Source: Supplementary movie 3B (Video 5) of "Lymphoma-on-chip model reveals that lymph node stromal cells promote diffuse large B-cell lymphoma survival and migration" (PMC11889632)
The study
The authors build a chip with a tubular vessel lined by human lymphatic endothelial cells, running through a collagen I gel that holds diffuse large B-cell lymphoma cells (line OCI-Ly18), with or without primary human lymph node fibroblastic reticular cells (FRCs). They use it to test what the stromal cells do to the lymphoma cells.

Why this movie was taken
It is the gel-with-FRCs condition, filmed by confocal time-lapse. Red is CellTracker Deep Red, loaded into the lymphoma cells before seeding; FRCs and vessel cells are not labelled. Coloured lines are computed tracks of single lymphoma cells, coloured by time from blue (early) to red (late). In the related figure the vessel lies at the top of the image. Single panel; printed clock runs from about 0:05 to 4:05 h, scale bar 10 µm. Culture day not stated.

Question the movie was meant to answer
How do individual lymphoma cells move in the gel when FRCs are present?

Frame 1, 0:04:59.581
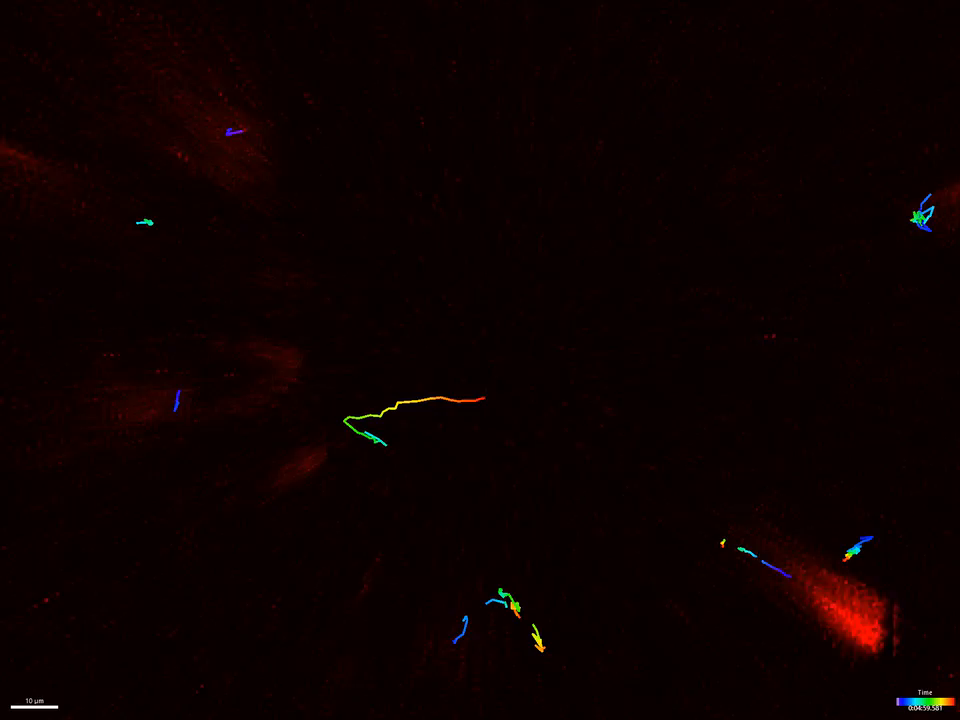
The chip models a piece of lymph node: B-lymphoma cells sit in collagen I beside a lymphatic-lined vessel, sharing the gel with fibroblastic reticular cells (FRCs). In lymph nodes, FRCs build the fibre network that lymphocytes crawl along and secrete chemokines such as CXCL12 and CCL19/21, plus survival factors such as BAFF. Lymphocytes typically move through such matrix in an amoeboid way, squeezing through pores by actomyosin contraction with little adhesion. FRCs could therefore guide lymphoma cells, hold them in place, or alter the collagen they must cross; the movie asks how single cells behave in their presence.

At the start, the lymphoma cells are sparse and unequally loaded with CellTracker: one is strong, several are faint, perhaps from uneven uptake, dilution by division, or depth. Their streaks point toward the middle of the view, probably from the perspective view of a deep stack, so I would not read them as polarised cells.

The complete tracks are already drawn, so they preview later movement. Most are short or folded back within roughly 10–15 µm, suggesting local probing, while one cell reverses and then travels about 30 µm fairly straight. Broken tracks may be one cell lost and refound. The FRCs are unlabelled, so contact with them cannot be seen.

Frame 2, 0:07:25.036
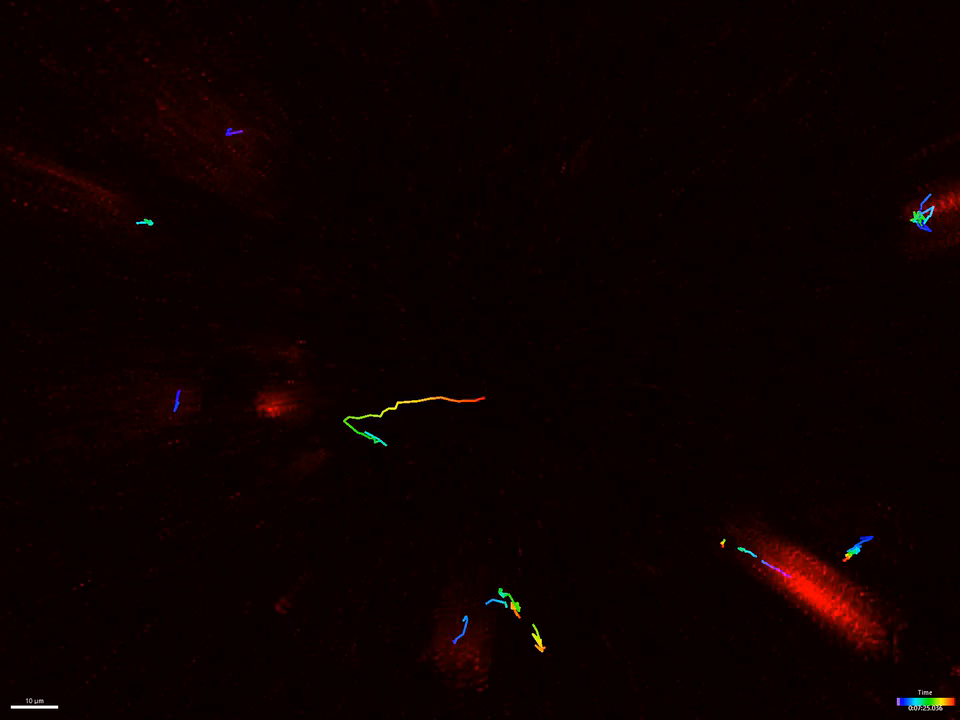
The strongly labelled lymphoma cell may already be crawling: its CellTracker signal shifts roughly 8–11 µm along its streak, in the direction its early track also takes. The image is renewed only about every five minutes, so this single step corresponds to about 2 µm/min. That is close to the 2.7 µm/min mean reported for B cells in slices of human diffuse large B-cell lymphoma (PMC8534096), and would fit amoeboid squeezing through collagen pores with little time spent building adhesions.

I would not credit motility alone, though. At the same time cells near both side edges and the lower edge brighten or extend inward, and a compact signal appears on the left while two faint neighbours fade. Independent cells would be unlikely to change together, so the gel or focus is probably shifting in depth, which the perspective view turns into movement along the streaks.

Brightness changes this fast also weaken my earlier suggestion of dye dilution by division, leaving depth as the likelier cause of much of the faintness. No FRC effect can be inferred yet.

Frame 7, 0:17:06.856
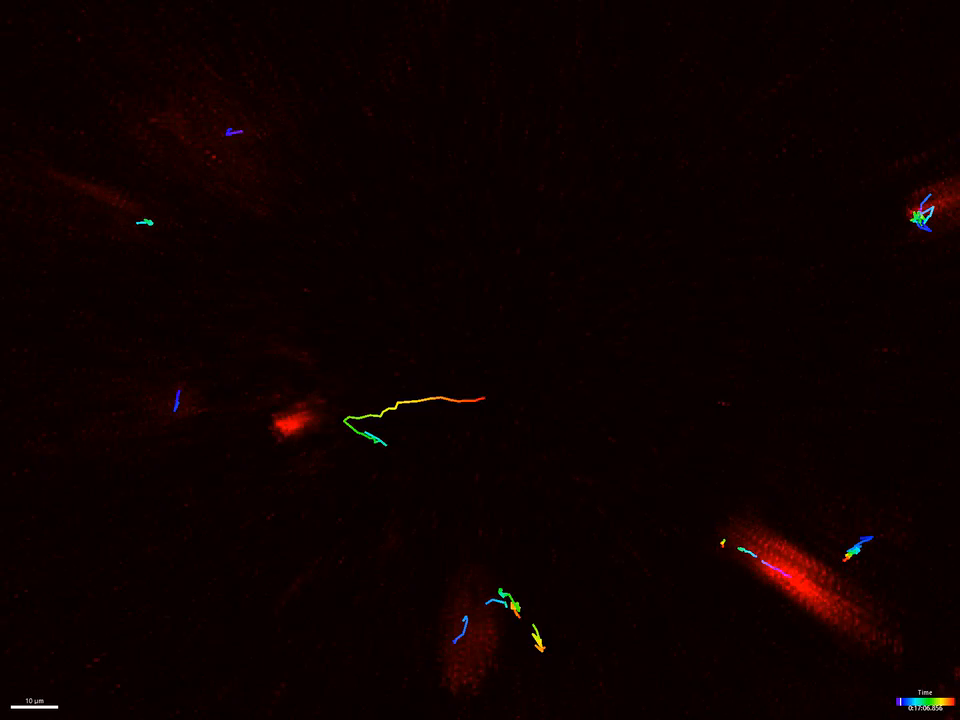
At least one lymphoma cell now seems to be crawling in its own right. The compact cell on the left brightens and moves about 5 µm in ten minutes, with more of that in the second half. Part of its path runs across the perspective streaks, which a depth shift alone would not produce. At roughly 0.5 µm/min, uneven progress like this would fit a cell pausing at tight collagen pores before pushing its body through, though no shape change is resolved. Its brightening probably means it is also moving into better focus.

The strongly labelled cell advances about 5–6 µm along its streak, so the first step's 2 µm/min should not be taken as a sustained crawling speed; much of that jump was probably depth shift. The cell near the right edge barely moves, in keeping with its tangled track.

Neighbours in the same gel therefore differ in motility. The companion transmitted-light movie of this field offers one possible reason: the compact cell lies within about 3 µm, in projection, of a long, dark, process-bearing cell, probably an FRC. Contact is likely but not resolved in depth.

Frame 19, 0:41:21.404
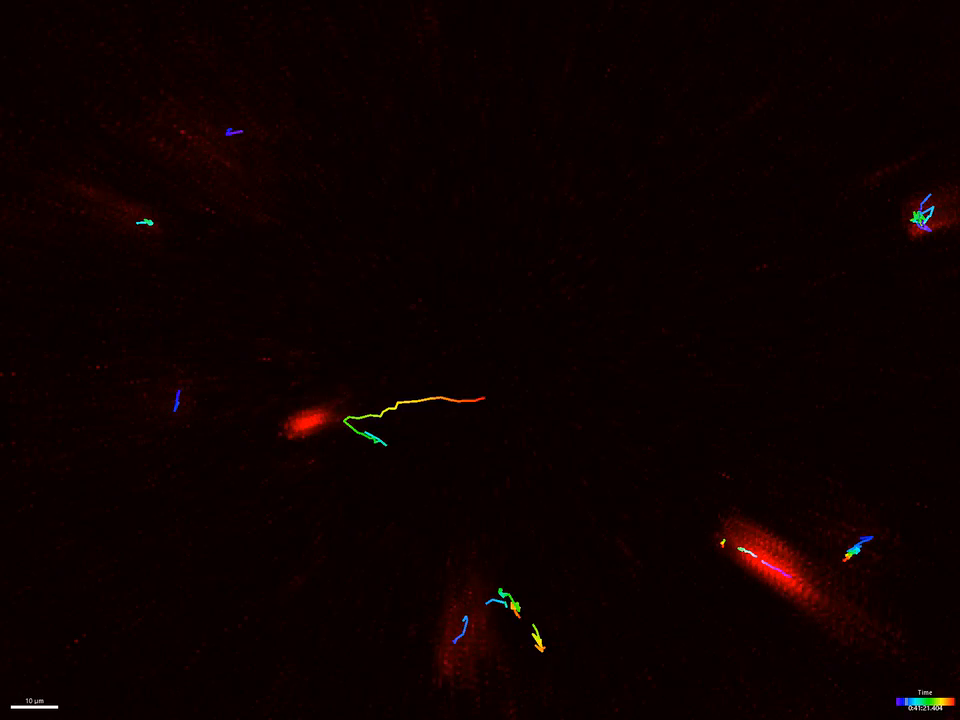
The lymphoma cells are mostly lingering, with slow, uneven displacement in place of sustained crawling. The compact cell on the left stays within about 1 µm for roughly the first half of this 24-minute interval, even slipping back slightly. It then moves about 4 µm, for a net gain of 3–4 µm. Its earlier 0.5 µm/min was therefore a short burst, not its usual pace. Stop-and-go movement would fit a cell delayed at tight collagen pores or held by adhesion. An FRC could supply that hold: in the companion transmitted-light movie the cell stays at the flank of the elongated stromal cell throughout, although adhesion itself is not shown.

The strongly labelled cell's whole signal slides inward, its bright part by about 6 µm, its leading edge by nearly 5 µm, while its trailing side dims. Because this runs along the perspective streak, it probably reflects movement in depth more than crawling across the view. The lower and right-edge cells shift inward too, by about 2 µm, so slow settling of the gel or focus may contribute. The companion view, which looks more directly down on the compact cell, shows a net gain of only about 1.6 µm; roughly half its apparent advance here is probably depth.

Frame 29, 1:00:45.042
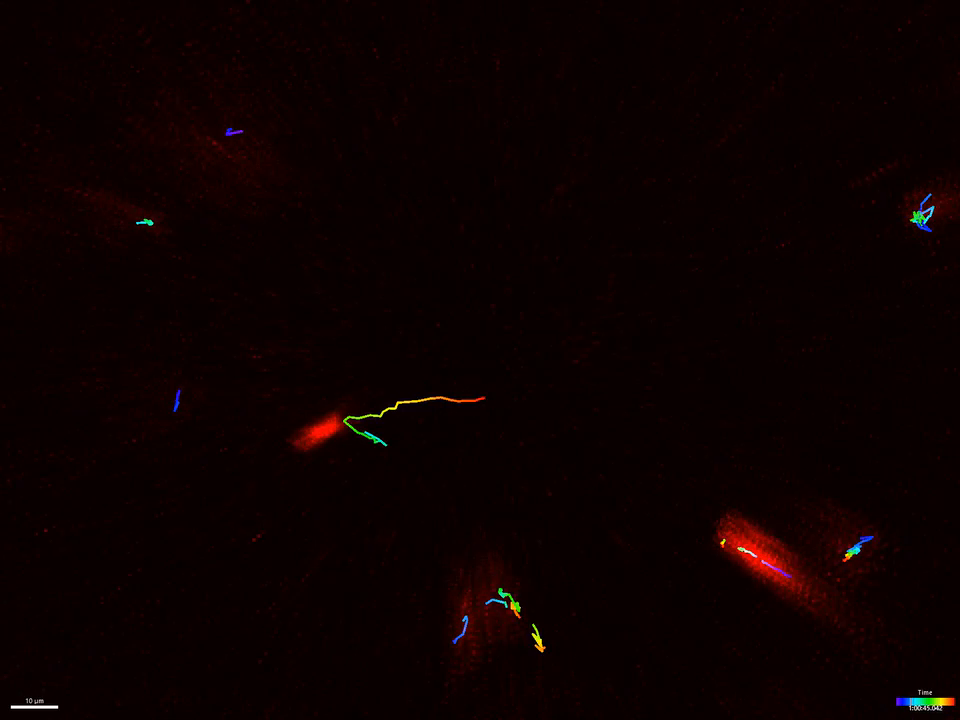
At least two lymphoma cells are creeping through the collagen, slowly and each on its own course. The compact cell on the left advances in small steps of about 1 µm for a net 3–4 µm in 19 minutes, about 0.2 µm/min. The companion view down its axis gives only 2 µm, so part is depth, but the sideways component appears in both and is probably real. Such slow displacement fits intermittent amoeboid squeezing, though passive remodelling of the gel around it remains possible.

The lower cell shifts several micrometres sideways toward its next track fragment, supporting the idea that broken tracks can belong to one cell. Its patchy, faint signal makes that distance uncertain.

The strongly labelled cell still slides inward, by about 3 µm at both ends, suggesting a depth change more than travel. The right-edge cell fades in place, and a faint signal emerges beside the strongly labelled cell, where a neighbour probably comes into view. Gradual depth settling of the gel can therefore explain part of what these cells do, but not the sideways movement of two of them. The compact cell remains beside the stromal cell; the labelled cells alone do not show what holds the others back.

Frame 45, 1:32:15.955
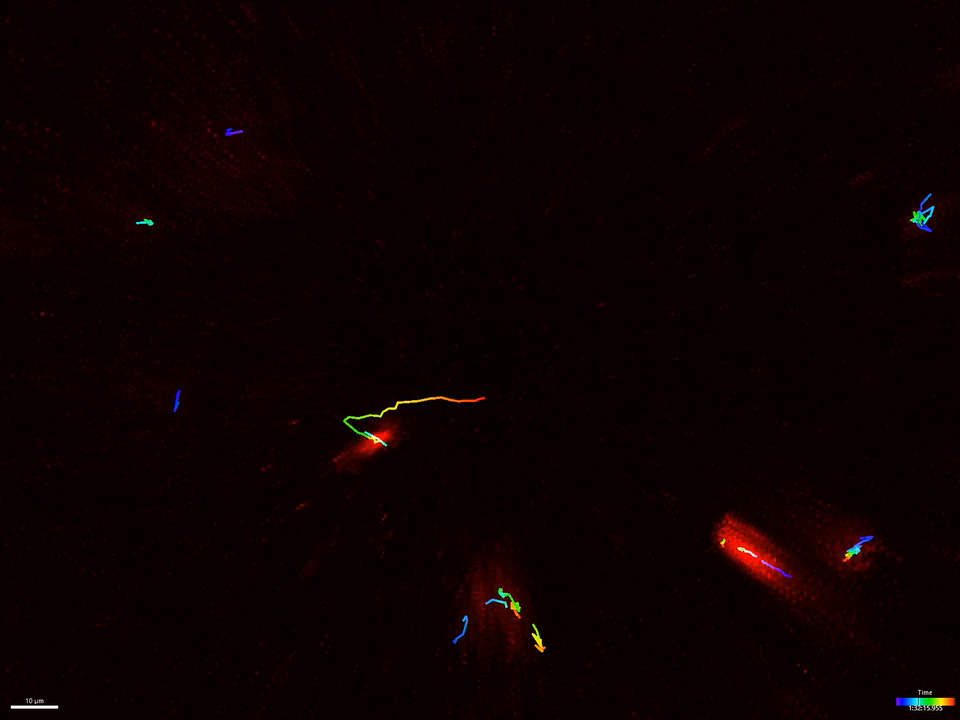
The compact lymphoma cell on the left now migrates persistently. It covers about 11 µm in 31 minutes, roughly one lymphocyte diameter, at an average of 0.35 µm/min. It creeps at first, makes a step of about 4 µm, slows, then advances another 3–4 µm. It crosses its perspective streak while the strongly labelled cell drifts only 1–2 µm, so uniform gel drift or refocusing cannot explain the path. Steps like these would fit an amoeboid cell forcing its body, probably the nucleus, through successive tight pores. Its CellTracker signal weakens, so it is probably moving in depth too.

The route has a likely stromal guide. In the companion transmitted-light movie the elongated cell, probably an FRC, has a thin process extending past the lymphoma cell, which moves outward along it, 2–3 µm away in projection. Lymph-node reticular fibres wrapped by FRCs carry adhesive matrix proteins and are thought to serve as lymphocyte paths (PMC2933709). Adhesion, chemokine, aligned collagen or pulling could each link the two here.

The cell has reached the start of the long drawn track, making it the likely owner of that later reversal; its earlier travel is missing from that track. The lower cell shifts another 3–4 µm in a similar direction, though diffuse. The neighbour beside the strongly labelled cell brightens in place as the right-edge cell fades, so motility remains uneven.

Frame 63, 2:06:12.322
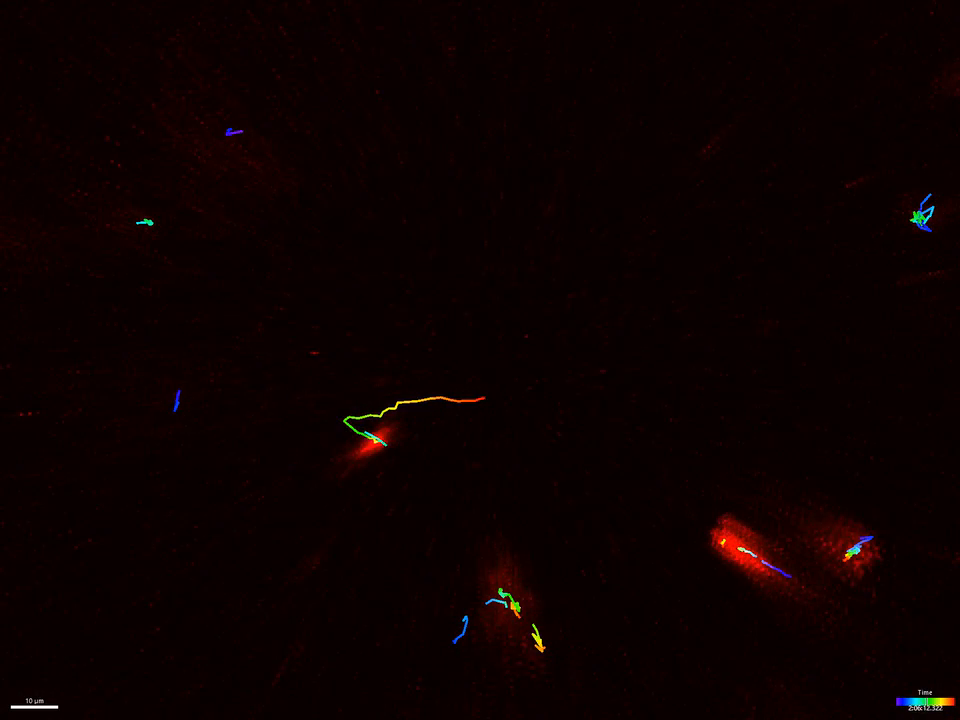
The compact lymphoma cell on the left stops advancing and backs up, so its persistent run has ended. Over roughly the first third of these 34 minutes it gains another 2–3 µm, reaching the far end of its early track. It then loses that gain, about half in one five-minute step and the rest over the next fifteen minutes or so, and pauses, finishing about 1 µm behind where it began. This supports my guess that it owns the long reversing track. Such a turn would fit an amoeboid cell blocked by tight pores that re-forms its front on another side, but no protrusion is resolved.

The stromal cell beside it is reshaping too. In the companion transmitted-light movie the process the lymphoma cell had followed thins over this interval while another extends in a different direction. Loss of that path, or a pull from the withdrawing process, could account for the reversal. The strongly labelled cell drifts inward by only 1–2 µm, gradually and without a matching reversal, so a gel or stage movement is a poor explanation.

The lower cell's faint signal shifts a couple of micrometres along its tracks. The neighbour beside the strongly labelled cell brightens without leaving its compact track, suggesting depth change more than travel, while the right-edge cell has nearly faded out.

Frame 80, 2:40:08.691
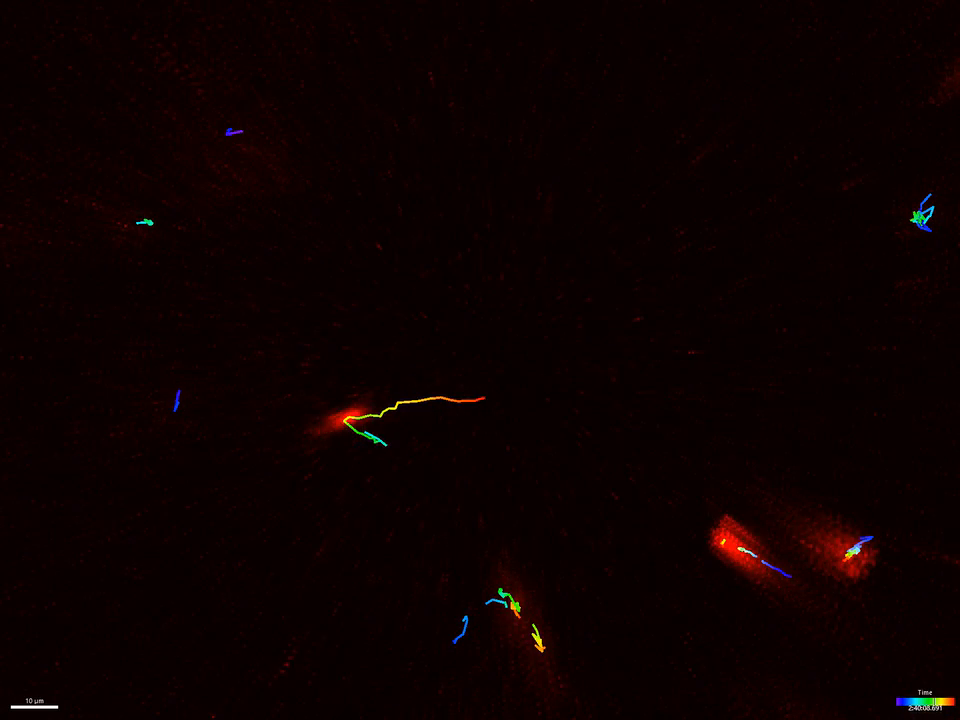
The compact lymphoma cell on the left turns its brief back-up into a real reversal, crawling about 8 µm back over 34 minutes. It lingers for ten minutes, then moves at roughly 0.2–0.4 µm/min, with its largest step, about 3 µm, bringing it to the bend of its long track near 2:35. In the last five minutes it already begins to turn again. Its path cuts across the perspective streak while the strongly labelled cell stays put, so gel or stage movement cannot explain this run. The cell has probably rebuilt its actomyosin polarity in a new direction after stalling, or is following a passage it already opened in the collagen.

In the companion transmitted-light movie the process it had followed outward is largely gone, and the lymphoma cell returns toward the body of the same stromal cell, probably an FRC. Active crawling back along the stroma and passive pulling by the withdrawing process both fit; a labelled cell outline alone cannot separate them. Meanwhile the newer stromal process lengthens in another direction.

The lower cell's faint signal shifts 4–5 µm toward its last track fragment, but spreads along the streak, so depth change contributes. The neighbour beside the strongly labelled cell brightens without travelling. Clear, sharply resolved movement thus remains confined to one cell.

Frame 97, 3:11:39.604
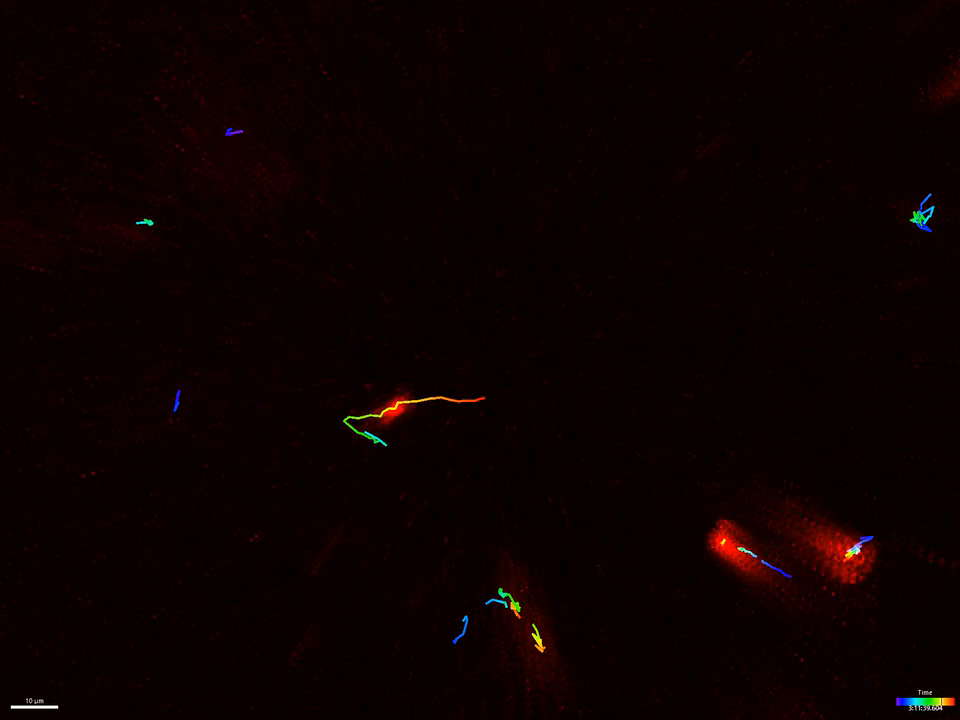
The compact lymphoma cell on the left has changed direction a second time, turning sharply at the bend of its track and crawling about 10 µm in 31 minutes, or 0.33 µm/min. Early on it has a faint trailing extension; it then advances about 5 µm in ten minutes as that extension disappears, and continues at a steadier 1.5 µm or so per five minutes without a clear pause. This sequence would fit an amoeboid cell re-establishing a front and then contracting its rear. However, the extension lies near the perspective streak, so movement in depth could contribute.

In projection, the cell takes a course several micrometres from its outbound one, so it is probably not reusing a passage it opened earlier, an idea I raised for the previous reversal. Its new heading does match the stroma: in the companion transmitted-light movie a long process now runs in the same direction, and the cell, after turning several micrometres away from it, advances along its flank and draws closer. The repeated turning may therefore follow a reshaping stromal path more than random searching, although a timing match in one cell does not prove guidance.

The strongly labelled cell stays put, arguing against gel drift. Its neighbour brightens in place and then levels off, the right-edge cell is no longer detectable, and the lower cell stays too diffuse to show clear travel.

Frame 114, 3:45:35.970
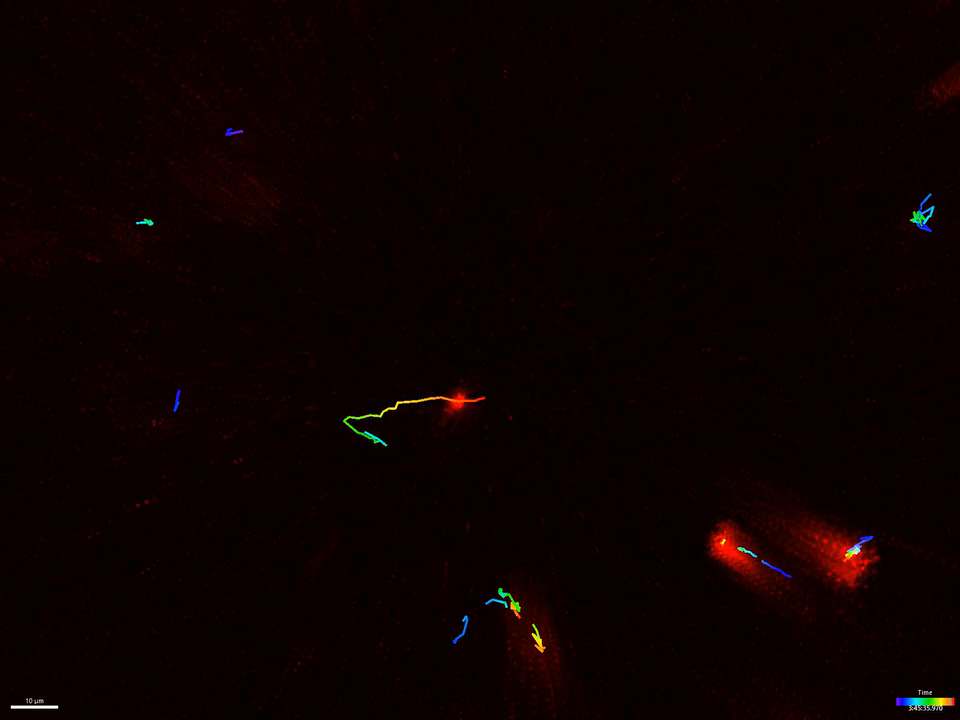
The compact lymphoma cell on the left keeps its new heading and covers about 13 µm in 34 minutes, close to 0.4 µm/min. It gains little at first, then 7–8 µm in roughly ten minutes, stalls for one five-minute step, and adds another 5–6 µm. That puts it about 25 µm from the bend of its track after more than an hour of mostly one-way travel. The cell has probably settled into a stable front–rear polarity.

The likeliest guide is stromal. In the companion transmitted-light movie the long process beside it extends well ahead of it, and the cell's centre keeps within about 2–4 µm of this process in projection. That is within a cell radius, so contact is probable but unproven; aligned collagen around the process or a chemokine gradient from it would look the same.

The stall fits delay at another tight pore. The cell also looks rounder, but it is nearing the centre of the perspective, where streaks shorten, so I would not call this contraction.

The vessel wall, visible in the companion movie, runs roughly parallel to its course, so the cell gives no sign of attraction to it. The strongly labelled cell, its neighbour and the lower cell make no clear advance, so this is the cell's own movement.

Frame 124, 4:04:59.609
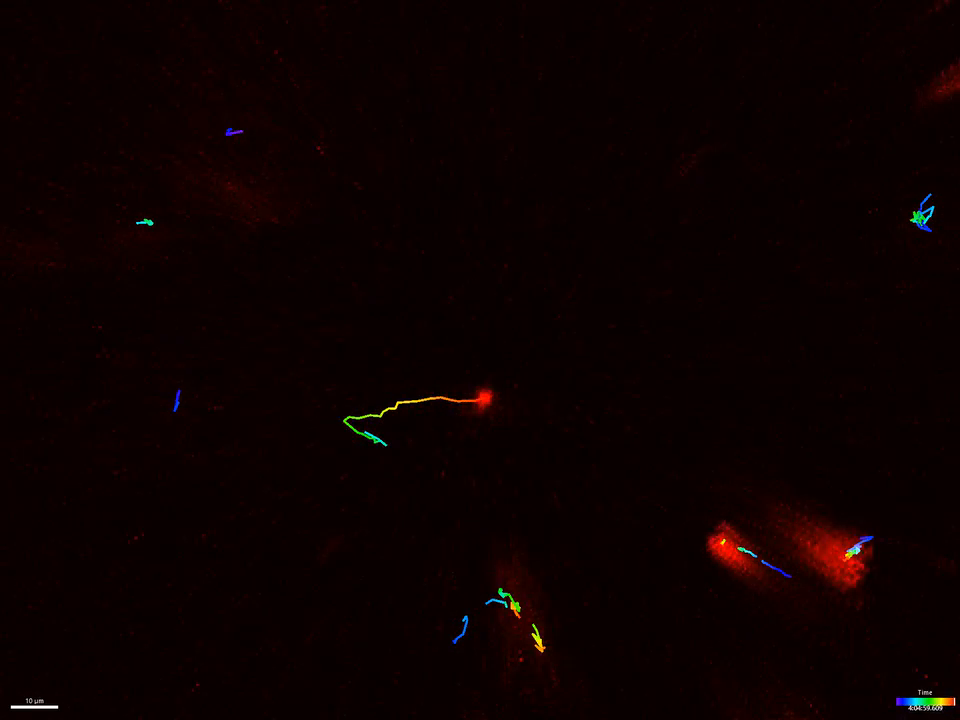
The migrating lymphoma cell keeps its front–rear polarity to the end, gaining another 5–6 µm in 19 minutes, about 0.3 µm/min. It moves in every five-minute step, fastest in the second and slowing to under 1 µm in the last, without a clear stop. The cell finishes about 30 µm from its last turn after nearly 90 minutes, further supporting sustained directional crawling over local searching. In the companion transmitted-light movie it is still beside the long stromal process, whose tip lies well ahead, so slowing at the end is not explained by running out of path.

The strongly labelled cell stays in place, its neighbour stays bright without travelling, and the lower cell shows only a shifting, diffuse signal. Over four hours, then, one cell explores widely, the lower cell traces a slow arc of about 15 µm, and the others mostly linger. Even the mover is far slower than B cells in slices of human lymph node, which average about 5.7 µm/min in reactive nodes and 2.7 µm/min in diffuse large B-cell lymphoma (PMC8534096). Dense collagen, FRC retention or poor viability could hold the others back; proximity to one stromal cell marks out the mover, but this field cannot show whether that is the cause.

